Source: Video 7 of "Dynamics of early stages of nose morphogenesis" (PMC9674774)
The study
The author films living chicken embryos by time-lapse microscopy, from the flat blastodisc to later head stages, and tracks tissue movements to ask how the territories of the eye, mouth and nose are positioned and shaped.

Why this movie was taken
It covers the presumptive eye region at the head end of the neural tube in late neurulation (about stage HH9) and supplies data for the tissue-flow maps of one figure. The embryo is untreated, removed from the egg and filmed on a flat Petri dish in white light, with no staining or fluorescence; grey levels are only optical contrast. Single panel, dorsal view, 10X, stated duration 2 h; no clock or frame interval is given. Scale bar 250 µm. Near the end a dotted outline labelled "Nasal territory" is drawn on the image; it is an annotation, not tissue.

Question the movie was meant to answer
How, if at all, do the neural tube and the presumptive eye tissue change in shape and position during this period?

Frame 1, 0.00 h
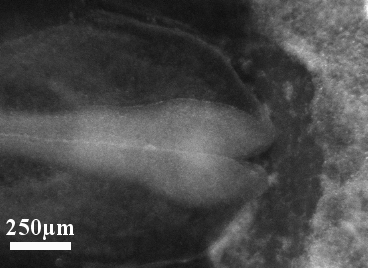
This is the head end of a living chick embryo seen from its dorsal side, where the neural plate is finishing its conversion into a tube. In chick, the neural folds rise, meet at the dorsal midline and fuse, while the forebrain walls bulge sideways as optic vesicles. These are later met by surface ectoderm that will form lens, and the nasal placodes arise from ectoderm near the anterior neural ridge. Closure, cell rearrangement, lumen pressure and pull from surrounding sheets could all shape this region; the film tests how the tissue actually moves, not which force drives it.

At the start, the folds are apposed along most of the visible tube, leaving a thin midline seam, but they still diverge at the rostral tip around a V-shaped notch, the open anterior neuropore. The tube already widens just behind this notch to roughly 440 µm, so the presumptive eye territories have begun to bulge, without a constricted stalk yet. Thinner head tissue flanks the tube, bounded by a curved fold that converges on its tip. Ahead lies a darker, thin zone, probably the proamnion, and then granular extraembryonic tissue, probably yolk-rich. Contrast is purely optical, so brightness probably reflects tissue thickness and scattering, not cell identity.

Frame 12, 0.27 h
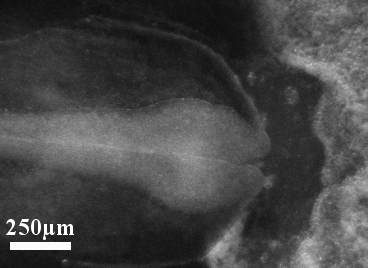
The anterior neuropore is closing, and mainly from one side: over about 16 minutes one rostral fold tip swings roughly 45 µm toward the midline while the opposite lip hardly moves, and the V-shaped notch narrows to a short slit with rounded lips. The lips are close, but their fusion cannot be seen at this resolution. In mouse, protrusions from the surface ectoderm at the fold tips help to complete closure (PMC4846376), and apical contraction of the neural folds may also help; which of these acts here is not shown.

Meanwhile the presumptive eye region broadens from roughly 440 to 470 µm, and its shoulders stand out more from the tube behind, which does not widen. Tissue is therefore converging at the tip while the eye territories bulge laterally. Rising lumen pressure is unlikely to be the sole cause while the lumen may still be open.

The sheet beside the head moves too. On the side of the swinging tip, fragments lying over the proamnion slide medially, by about 60–70 µm near the flanking fold and about 20 µm farther away, more than the small shift of the whole head. The sheet is probably being drawn in toward the head fold, so it could help to push that fold tip across. The flanking fold looks crisper and may be deepening, although a drop in overall image brightness also changes its contrast.

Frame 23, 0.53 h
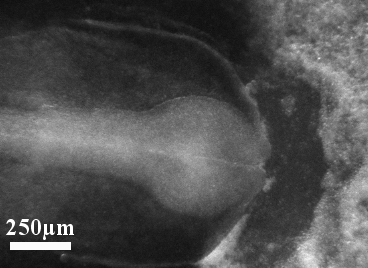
The anterior neuropore has now shut: the slit faded from about 0.4 h until only a thin seam ran to the rostral edge, giving the forebrain one nearly continuous rounded front. The lips are apposed, but epithelial fusion and separation of the neural tube from surface ectoderm cannot be confirmed here.

The presumptive eye region keeps widening at a similar pace, from roughly 470 to 490 µm, while the tube just behind it narrows by about 15 µm. The caudal shoulders become rounder and advance rostrally by up to about 15 µm while the rostral tip barely moves, so a smooth flare is turning into paired optic bulges. This argues for local reshaping rather than forward elongation.

Because widening began before the pore shut, a sealed, pressurised lumen was probably not needed to start it, though pressure could contribute from now on. Local epithelial rearrangement, or a tube behind that narrows or resists expansion, could also produce this shape. On one side the proamniotic sheet continues to slide medially by roughly 40 µm, carrying a fragment up against the flanking fold, while the fold itself is pushed slightly outward beside the bulge. The sheet may therefore be tucking in at the head fold.

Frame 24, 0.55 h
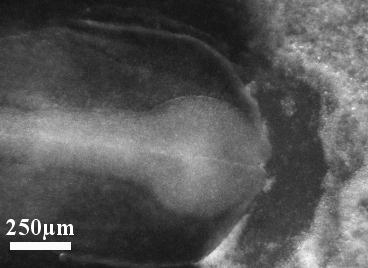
The forebrain did not visibly change over this interval of about one minute. The apposed folds neither spring apart nor seal further: the midline seam still runs to the rostral edge and ends in the same small indentation, so the front is not yet perfectly smooth. The presumptive eye region stays near 490 µm wide, and the flanking fold still converges on the tip.

This stillness fits slow tissue remodelling. At the earlier widening rate, about 1.5 µm per minute, the optic bulges would grow by less than this image can resolve. The lips' unchanged position gives no sign of a rapid snap shut or elastic recoil, but one minute is too short to show that they have fused or that widening has stopped. The whole image, brain and background alike, brightens in one step here, which is a change of exposure or lighting and not a tissue event.

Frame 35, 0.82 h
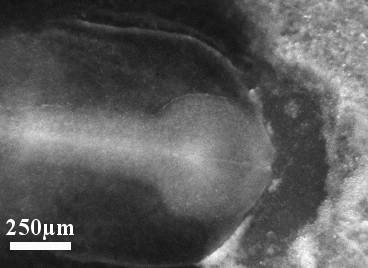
The forebrain is now rounding off its closed front while the eye territories keep bulging. The midline indentation left by the neuropore fills in, its base advancing about 25 µm while the lip beside it advances only about 15 µm. The seam behind it gradually fades, and because this continues over many minutes it fits progressive sealing or remodelling of the apposed folds, although focus could contribute and fusion remains unproven.

The presumptive eye region widens from about 495 to 520 µm, roughly 1.6 µm per minute, much the same pace as before the pore shut. Its caudal shoulders sharpen and shift rostrally by about 15–20 µm, while the tube just behind narrows by roughly 10–20 µm. Probably the epithelium is reshaping locally to define a neck between eye field and tube. Surface fragments and the proamnion border shift the same way, so part of the advance is shared tissue movement or drift, not forebrain elongation.

Closure is followed neither by a burst of inflation nor by a slowdown. This gives no sign that sealing triggers a pressure-driven change, though slow pressure-driven growth remains possible.

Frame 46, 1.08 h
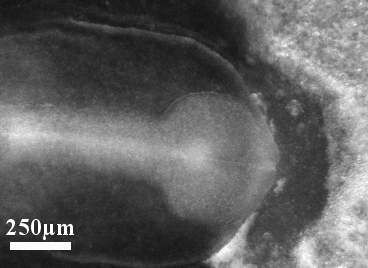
The whole optic bulge now slides gradually rostrally while its caudal neck keeps sharpening. The forebrain front and the caudal shoulders both advance about 15–20 µm, so the bulge moves without clearly lengthening. The presumptive eye region widens from about 520 to nearly 540 µm, somewhat more slowly than before, and most of this gain comes early in the interval. The tube behind shows no matching expansion and may narrow by a few µm.

Drift alone cannot explain this advance: the outer border of the proamnion moves only about 5 µm, so the dark gap ahead of the head narrows. Fragments beside the tip travel with it, and the flanking fold moves forward too. The head is thus advancing relative to extraembryonic tissue; axial elongation pushing from behind or head-fold movement are plausible causes, neither tested here.

The proamniotic sheet to one side, which slid medially earlier, now nearly holds its place. A fine midline line persists at the front, so the earlier fading of the seam is weak evidence for sealing. Widening without a jump favours gradual epithelial remodelling, though sustained lumen pressure could also contribute.

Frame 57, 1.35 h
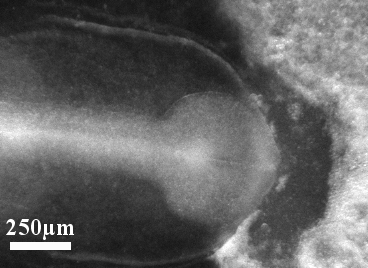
The forebrain nearly holds its position and shape, so both the forward slide and the lateral widening have stalled. Its front and the caudal shoulders of the optic bulge shift by only about 5 µm or less, and the presumptive eye region stays near 540 µm wide. The neck remains sharp without clearly narrowing further. The bulge is therefore neither recoiling nor inflating; any remaining outgrowth is too slow to detect here.

The clearest change is outside the brain. On one side the granular extraembryonic margin moves gradually toward the head and gains a ridge-like edge. On the other side the flanking fold is drawn inward by roughly 7–16 µm, and a fragment just ahead of it moves medially by about 30 µm. Directly ahead, the proamnion border retreats by about 10–15 µm. This uneven motion suggests that the surrounding sheets are bending or redistributing tension, rather than drifting as one; whether they restrain the head is untested.

At the midline, the line near the front fades while a dark line farther back becomes clearer, so neither change can establish fusion.

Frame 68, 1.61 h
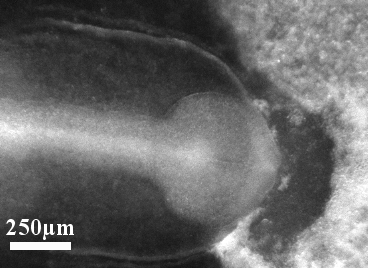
The tissues around the head now converge toward its midline while the forebrain stays nearly still. The flanking folds creep inward from both sides, by roughly 8–16 µm on the side of the advancing granular margin and 18–24 µm on the other, faster than in the previous quarter hour. Fragments near the tip also shift medially, by about 20–30 µm on each side. Opposite motions on the two sides rule out simple drift; the head folds are probably drawing in or deepening, as the surrounding sheet narrows across the axis. Whether this is active contraction or tension released in flat culture is unknown.

The optic bulge is not visibly squeezed. It stays about 540 µm wide, with its front and neck within about 10 µm of their former positions, so the outgrowth plateau persists. The brain wall or its lumen pressure may resist compression, or the surrounding sheets may slide past it without transmitting much force.

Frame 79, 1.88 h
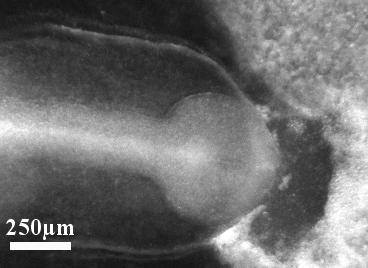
The sheets around the head keep drawing toward its midline, still from both sides and now faster, while the optic bulge stays almost put. The flanking fold moves inward by about 20–25 µm on the side of the advancing granular margin and by a similar 23–29 µm on the other. Surface fragments to either side of the proamnion each shift medially by roughly 30–35 µm, gradually rather than in a jump. Directly ahead, the proamnion border has turned back toward the head by about 5–15 µm. The fragment just ahead of the tip and the front's midline mark hardly move. This pattern fits narrowing of the surrounding sheet as the head folds draw in, by active contraction or relaxation of flat-culture tension.

The presumptive eye region no longer widens and may have given slightly: both flanks move inward by a few µm, taking it from about 540 to 530 µm, near the limit of measurement. Its front and neck are essentially fixed. The folds moved several times farther than the brain's flanks over the past 30 minutes, which suggests that the sheets mostly slide past the brain or that its wall resists them. Slight compression could also help to hold outgrowth at its plateau.

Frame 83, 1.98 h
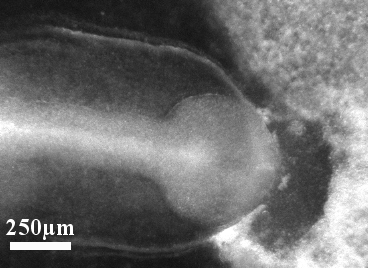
The forebrain holds its shape over these six minutes while the tissue around it continues to creep toward the midline from both sides. The flanking fold moves inward by about 8–12 µm on the side of the advancing granular margin and by about 6–8 µm on the other, and the fragments to either side of the proamnion follow by about 5 µm. The pace, a little over 1 µm per minute, is close to that of the preceding interval. The inward drawing therefore shows no burst or reversal, which fits slow tissue remodelling or gradual relaxation of tension better than a sudden contraction.

The presumptive eye region stays near 530 µm wide, and its front, neck and midline mark are essentially fixed. The bulge contour on the advancing side may have shifted inward by about 4 µm, but that is within measurement error and is not by itself evidence of squeezing. The optic bulges are still broad, with no narrow stalk, so the plateau probably marks a pause in outgrowth rather than its completion.

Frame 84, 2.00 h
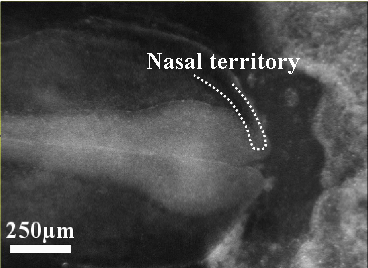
The forebrain has not reopened: this image is an annotated still taken from about 0.27 h, held unchanged to the end of the film. The front again has a slit with rounded lips, a sharp midline seam and an eye region about 470 µm wide, as it did while the neuropore was closing. Brain, flanking folds and extraembryonic margin would all have to reverse in about a minute, so no new tissue movement can be read here.

The outline marks a narrow strip of presumptive nasal tissue, about 60 µm wide near its tip, on one side only. It lies between the optic bulge and the flanking fold, ending on the fold tip that swung across to close the neuropore. No optical boundary defines it; the author inferred it. In other chick embryos, prospective olfactory placode ectoderm lies on either side of the rostral midline around the stage of neuropore closure (PMC4330794), which fits.

Neuropore closure, optic widening and later fold convergence probably moved and bent this strip, although the film does not track its cells or test the forces.

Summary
The forebrain closes and bulges sideways while the surrounding sheets fold and move partly independently of it. At 0.00 h the neural folds are apposed along the tube but open at the anterior neuropore. One fold tip swings across to a nearly stationary opposite lip, and by about 0.5 h only a thin seam remains; fusion itself cannot be seen. The presumptive eye region widens from about 440 to 490 µm by 0.53 h and, with no slowdown at closure, to about 520 µm by 0.82 h. It reaches about 540 µm near 1.1 h and then stops. The tube just behind narrows by a few tens of µm from 0.27 to 1.08 h, so a smooth flare becomes rounded optic bulges behind a closed front.

From about 0.55 to 1.1 h the forebrain slides rostrally, partly with its surroundings and partly relative to the proamnion border, then stalls. The proamniotic sheet on one side already slides medially during the first 0.8 h. From about 1.1 h inward motion appears on the other side as well, and the flanking folds then draw in from both sides with increasing speed. The brain yields only slightly, to about 530 µm. Local epithelial remodelling probably shapes the bulges; forces were not measured. The labelled 2.00 h image is a still from about 0.27 h, showing the inferred nasal strip between optic bulge and fold. Times assume the stated duration.

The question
The neural tube and presumptive eye tissue do change, and the movie answers this clearly for gross outline but only partly for tissue movement. The frames at 0.00, 0.27 and 0.53 h show the neuropore closing and the eye region widening. Those from 0.55 to 1.08 h show it widening further, with the caudal shoulders sharpening and shifting rostrally. Those from 1.35 to 1.98 h show a plateau in shape and position, after a total widening of a little over 20%.

One embryo without labelled cells cannot show whether cells rearrange, divide or flow between territories, or which forces act. The view from above also hides depth. The nasal territory is annotated, not tracked.

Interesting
The eye region widens at much the same pace before and after the neuropore shuts, while the tube behind it narrows. This could mean that local tissue rearrangement, rather than pressure in a sealed lumen, sets the pace, at least at first. I am confident of the shape change, less of the mechanism. Membrane-labelled cell tracking, with lumen puncture as a pressure test, would help.

The gap between the optic bulge and the fold beside the nasal strip, measured at one place along the axis, shrinks from roughly 250 to 160 µm by 1.88 h. Most of this comes from the fold moving in, less from the bulge moving out. Nasal precursors may be gathered or bent there. I am confident of the narrowing, not of its effect on fate. Local dye labelling followed to the placode stage would test it.

The neuropore closes mainly from one side, and the proamniotic sheet on that same side slides medially at the same time; later the granular margin advances there too. This may reflect uneven tension or mounting on the dish, and whether the sheet helps to close the fold is unknown. I am confident of the motion, unsure of its cause. Replicates in tensioned culture and laser cuts of the sheet would separate these.

